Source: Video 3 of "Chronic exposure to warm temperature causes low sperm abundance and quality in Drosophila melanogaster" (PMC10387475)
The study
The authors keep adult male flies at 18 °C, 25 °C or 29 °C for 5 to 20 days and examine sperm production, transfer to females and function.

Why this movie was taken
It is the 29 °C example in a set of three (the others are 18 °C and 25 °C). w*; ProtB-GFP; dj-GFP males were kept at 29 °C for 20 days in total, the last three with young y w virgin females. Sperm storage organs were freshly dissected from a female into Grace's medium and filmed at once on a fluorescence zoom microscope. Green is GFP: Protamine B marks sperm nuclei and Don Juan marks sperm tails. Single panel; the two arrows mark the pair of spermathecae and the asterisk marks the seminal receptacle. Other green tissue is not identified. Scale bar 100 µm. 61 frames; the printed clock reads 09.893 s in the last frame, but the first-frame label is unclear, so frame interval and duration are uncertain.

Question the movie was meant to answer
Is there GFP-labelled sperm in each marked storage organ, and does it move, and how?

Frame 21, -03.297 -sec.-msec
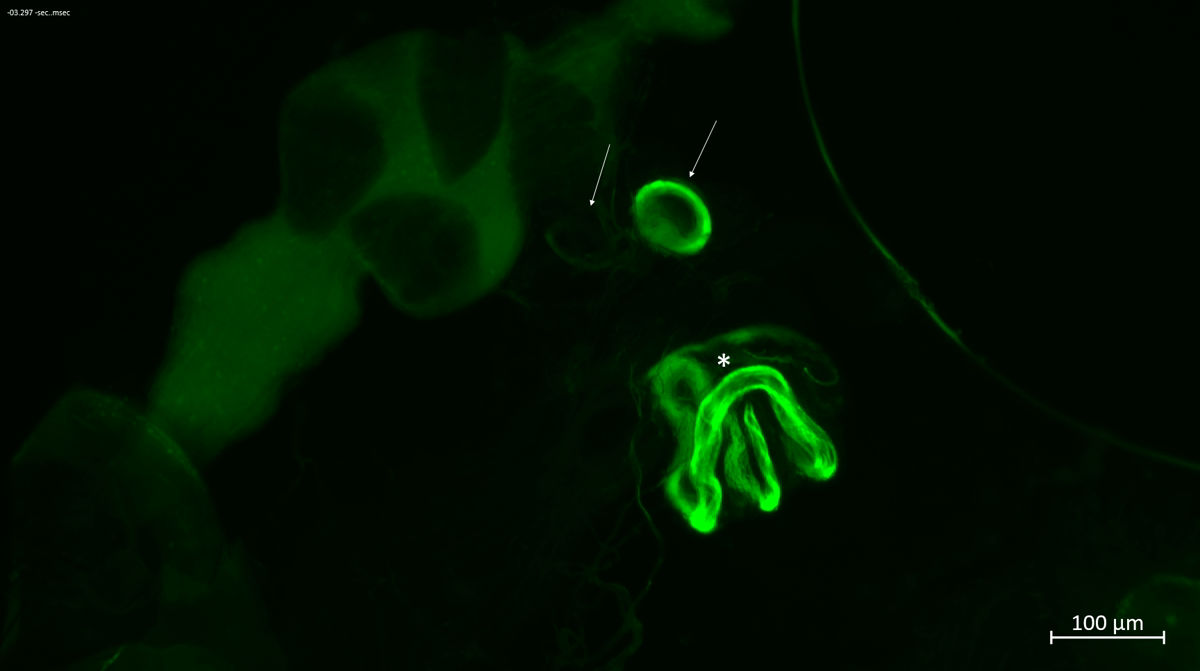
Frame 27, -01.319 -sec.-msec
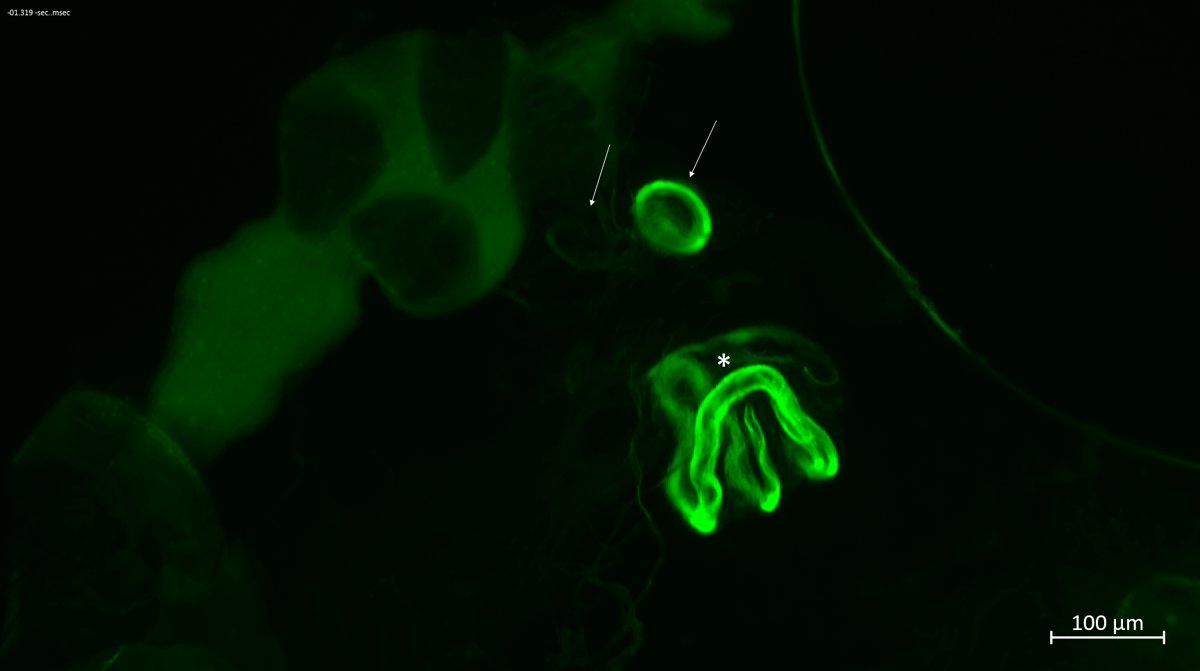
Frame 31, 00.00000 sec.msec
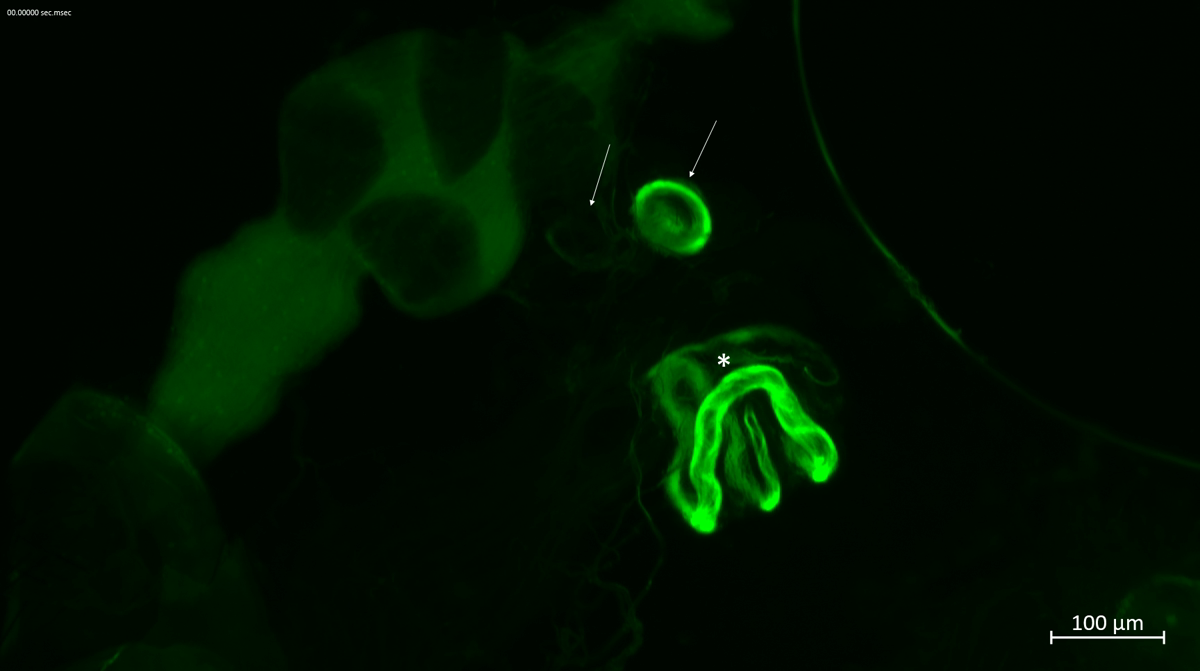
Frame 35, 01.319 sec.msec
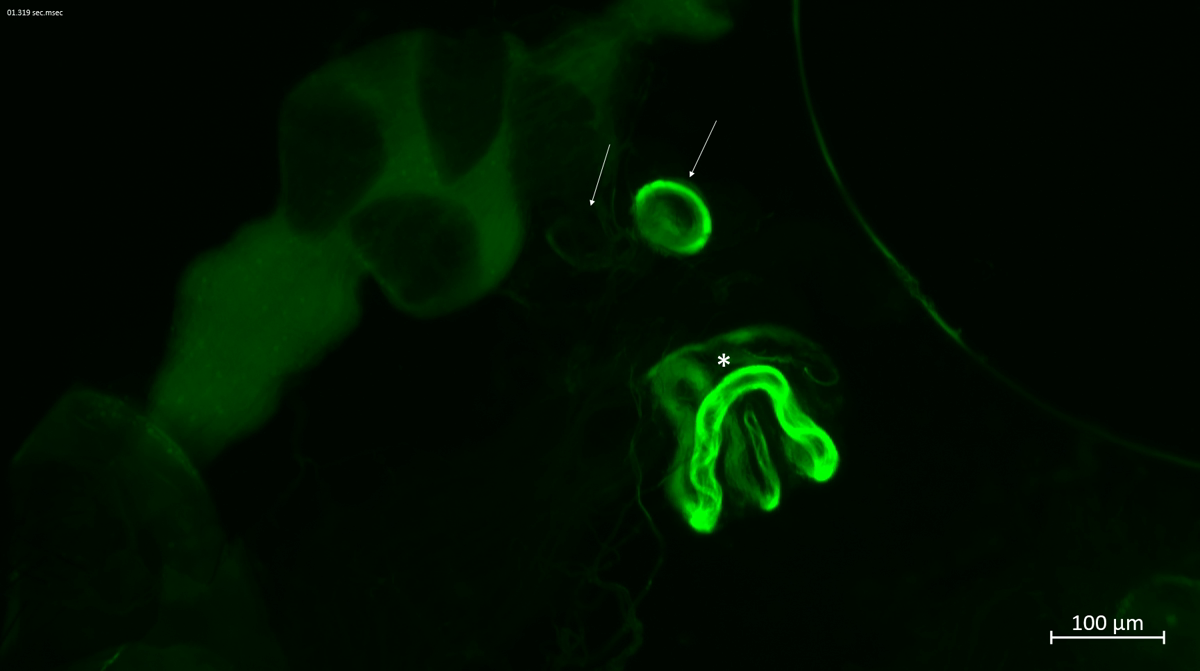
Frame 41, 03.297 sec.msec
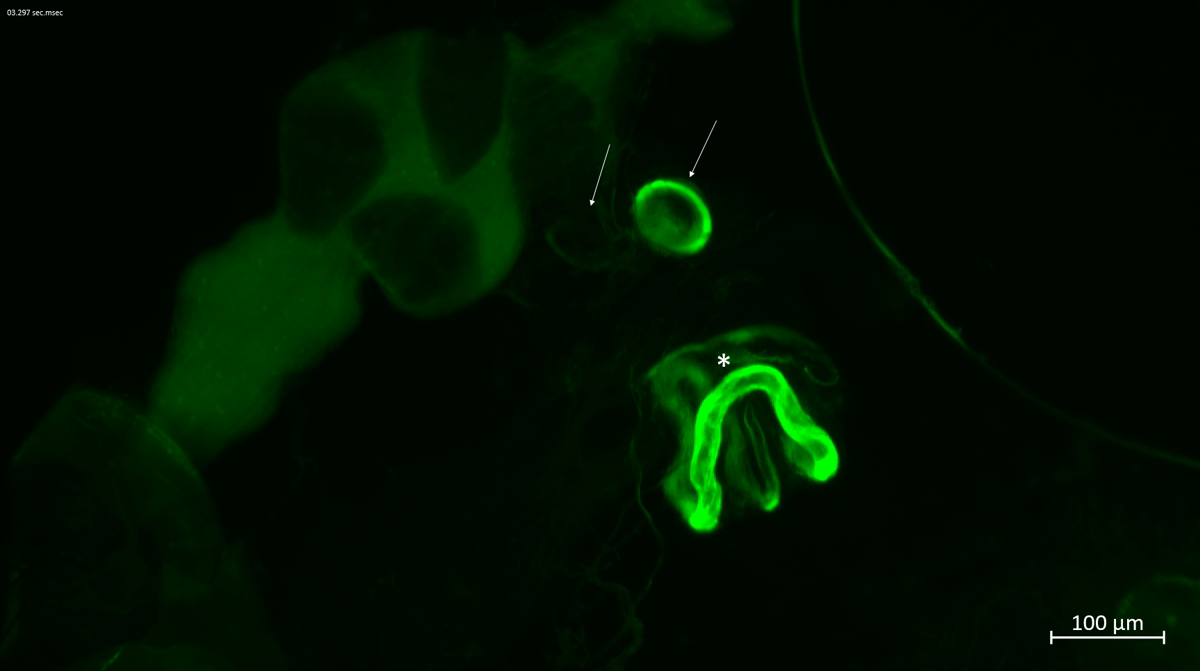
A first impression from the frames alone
Slow reversible exchange of signal between receptacle segments, with the middle loop's strands staying thin and sharp while they dim. Seen: the middle loop is bright around frames 18-19, dims through frames 33-46 and is bright again by frames 52-57. The coil's dark centre and the fainter limb fade and return with it, while the arch and outer limb look fuller and smoother in between. The notes measured a middle-loop loss of more than half, but a fall of only about 5-6% in total receptacle signal. The notes favour tilt or focus. Two things in the frames do not fit simple defocus. In frames 33-43 the middle loop's two strands look thinner and straighter but still sharp, where defocus should broaden them. The thin hooked thread beside the arch and the brighter spermatheca's rim also keep their appearance, so the whole stage did not change focus. Inference: sperm may shift back and forth between neighbouring segments over many seconds, driven by the tubule's muscle or by the sperm together, on top of the fast churning. The coil does blur, so a local tilt of part of the tubule remains a serious alternative, and the arch may be too near saturation for exact bookkeeping.

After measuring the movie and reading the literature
Stored sperm shift between stretches of their tube
In one dissected fruit-fly sperm-storage tube, one loop lost more than half its sperm signal and refilled within seconds while other stretches gained and then lost a similar amount, so stored sperm seem to shift in bulk along the tube rather than only churn in place.

The cause could not be tested: no muscle label, block, immotile sperm or volumetric imaging exists. The tests of a travelling pulse came out mixed. What holds is a bulk shift in one receptacle of one female.

A mated fly keeps most of her sperm in the seminal receptacle, a long folded blind tube. The first reader saw one loop dim and recover, and asked whether sperm moved or focus changed. The loop loses about 60% of its signal from frame 18 to 43 and is back by 57; the fainter limb and coil follow, while arch and outer limb do the reverse. The receptacle total changes by -4%, then +1%. A quarter of the first loss is unmatched, possibly hidden by saturation in the outer limb. The spermatheca stays steady and landmarks move 0.2 pixel or less.

Defocus is a poor fit. The strands keep their width while peak height halves. Blurring bright frames brightens the gap between limbs and cannot take the loop below 0.71; in the movie the loop falls to 0.40 and the gap darkens to 0.51. The coil and fainter limb do soften briefly, so some tilt may be added.

Is it exchange between neighbours, as proposed, or a pulse along the tube? In the first of three events, peaks pass in order through seven segments, from left limb (frame 7) to middle limb (20). This beats a standing-exchange model (p=0.0005; p=0.036 under a stricter null). The trough (p=0.061) and second peak (p=0.136) do not, the arch and outer limb break the order in the first event, and one standing pattern holds 74% of the variance. Filling fronts cross the hairpin in both rises, but the single fall has none. I chose the segments after looking, and the hidden joins of the tube are inferred. I call the pulse even odds.

The middle limb is slightly wider when emptier, so squeezing is not seen there; muscle elsewhere, swimming or damage from dissection remain possible.

Of two other movies, the 25 °C one shows a one-way bulk shift without a reliable order; the 18 °C one shows none above its control. The full cycle was seen once in three movies. Temperature cannot be judged.

The paper reports only normal motility; Figs. 2, 6 and 7 show no receptacle dynamics. The nearest opened paper proposes that receptacle muscle governs flow; a measured bulk shift is what is left as new, unless Manier 2010 or Yang & Lu 2011, unread here, describe it.

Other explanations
1. Defocus or local tilt as main cause (about 7%). Blurring f16-21 never takes the loop below 0.71, even at sigma 14 px, and raises gap 1.1-3.3-fold and halo up to 2.5-fold; observed 0.40, 0.51, 0.69. For it: coil and fainter limb soften near f37. That low-magnification widefield conserves light under tilt is general optics, not tested here.
2. Bleaching or lamp change (under 1%): reversible, opposite in sign between segments, reference tissue steady.
3. Saturation or display scaling as whole cause (about 3%): the middle limb has 0% saturated pixels at its minimum; clipping does distort the amounts.
4. Standing or unordered exchange between segments, no travelling pulse (about 40%). For: one standing pattern holds 74-92% of variance, trough and second peak do not beat the null over 7 segments. Against: first event and refill fronts.
5. Drivers, not separable here: circular-muscle peristalsis (muscle exists, peristalsis named; no constriction in segments measured) or collective swimming (directions unresolved at 0.33 s).
6. Dissection or medium effect: cut tissue may behave abnormally; not excluded.

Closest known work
Nearest: PMC10847118 (opened, passages): receptacle as closed tube with circular muscle; peristaltic contractions and corrugated intima proposed to govern flow and pressure, mechanism left open. Same: organ, possible driver. New here: a measured bulk shift of sperm between segments in a living dissected receptacle.
PMC3098850 (opened): live dual-colour imaging, single sperm swim tail-first in uterus and receptacle; proximal sperm form a dense mass. Differs: individual direction, not segment content.
PMC3210755 (opened, passages): after gland ablation receptacle sperm clump and leave the rest empty. Differs: immotile, static.
PMC10786823 (opened, passages): mass movements in the male seminal vesicle from whole-organ contraction. Same: bulk motion. Differs: male organ.
PMC7523561 (opened, passages): sperm competition genetics, no such dynamics.
Recalled, not opened: Manier 2010 (stored sperm constantly moving) and Yang & Lu 2011 (sperm motility in the tract). Either may already describe bulk shifts.

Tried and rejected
Synthetic blur as defocus model, drift and whole-stage refocus; lamp and bleach correction; repeated frames. Emptying front through the hairpin: no consistent slope (616, -454, -228 µm/s at three thresholds). Fine-texture kymographs: no readable direction. Whole-tube order: fails at arch and outer limb in the first event. Standing-exchange null: beaten by the first event, not by trough or second peak over 7 segments. S2 fronts: mostly not ordered. 'Chorionline' reference dropped, its box overlaps the outer limb. Two-peak detection fails when the loop is full, f17-25; edge detection picked inner strands at f13, f21, f25. Ten literature searches used or nearly so; none returned a description of the shift.

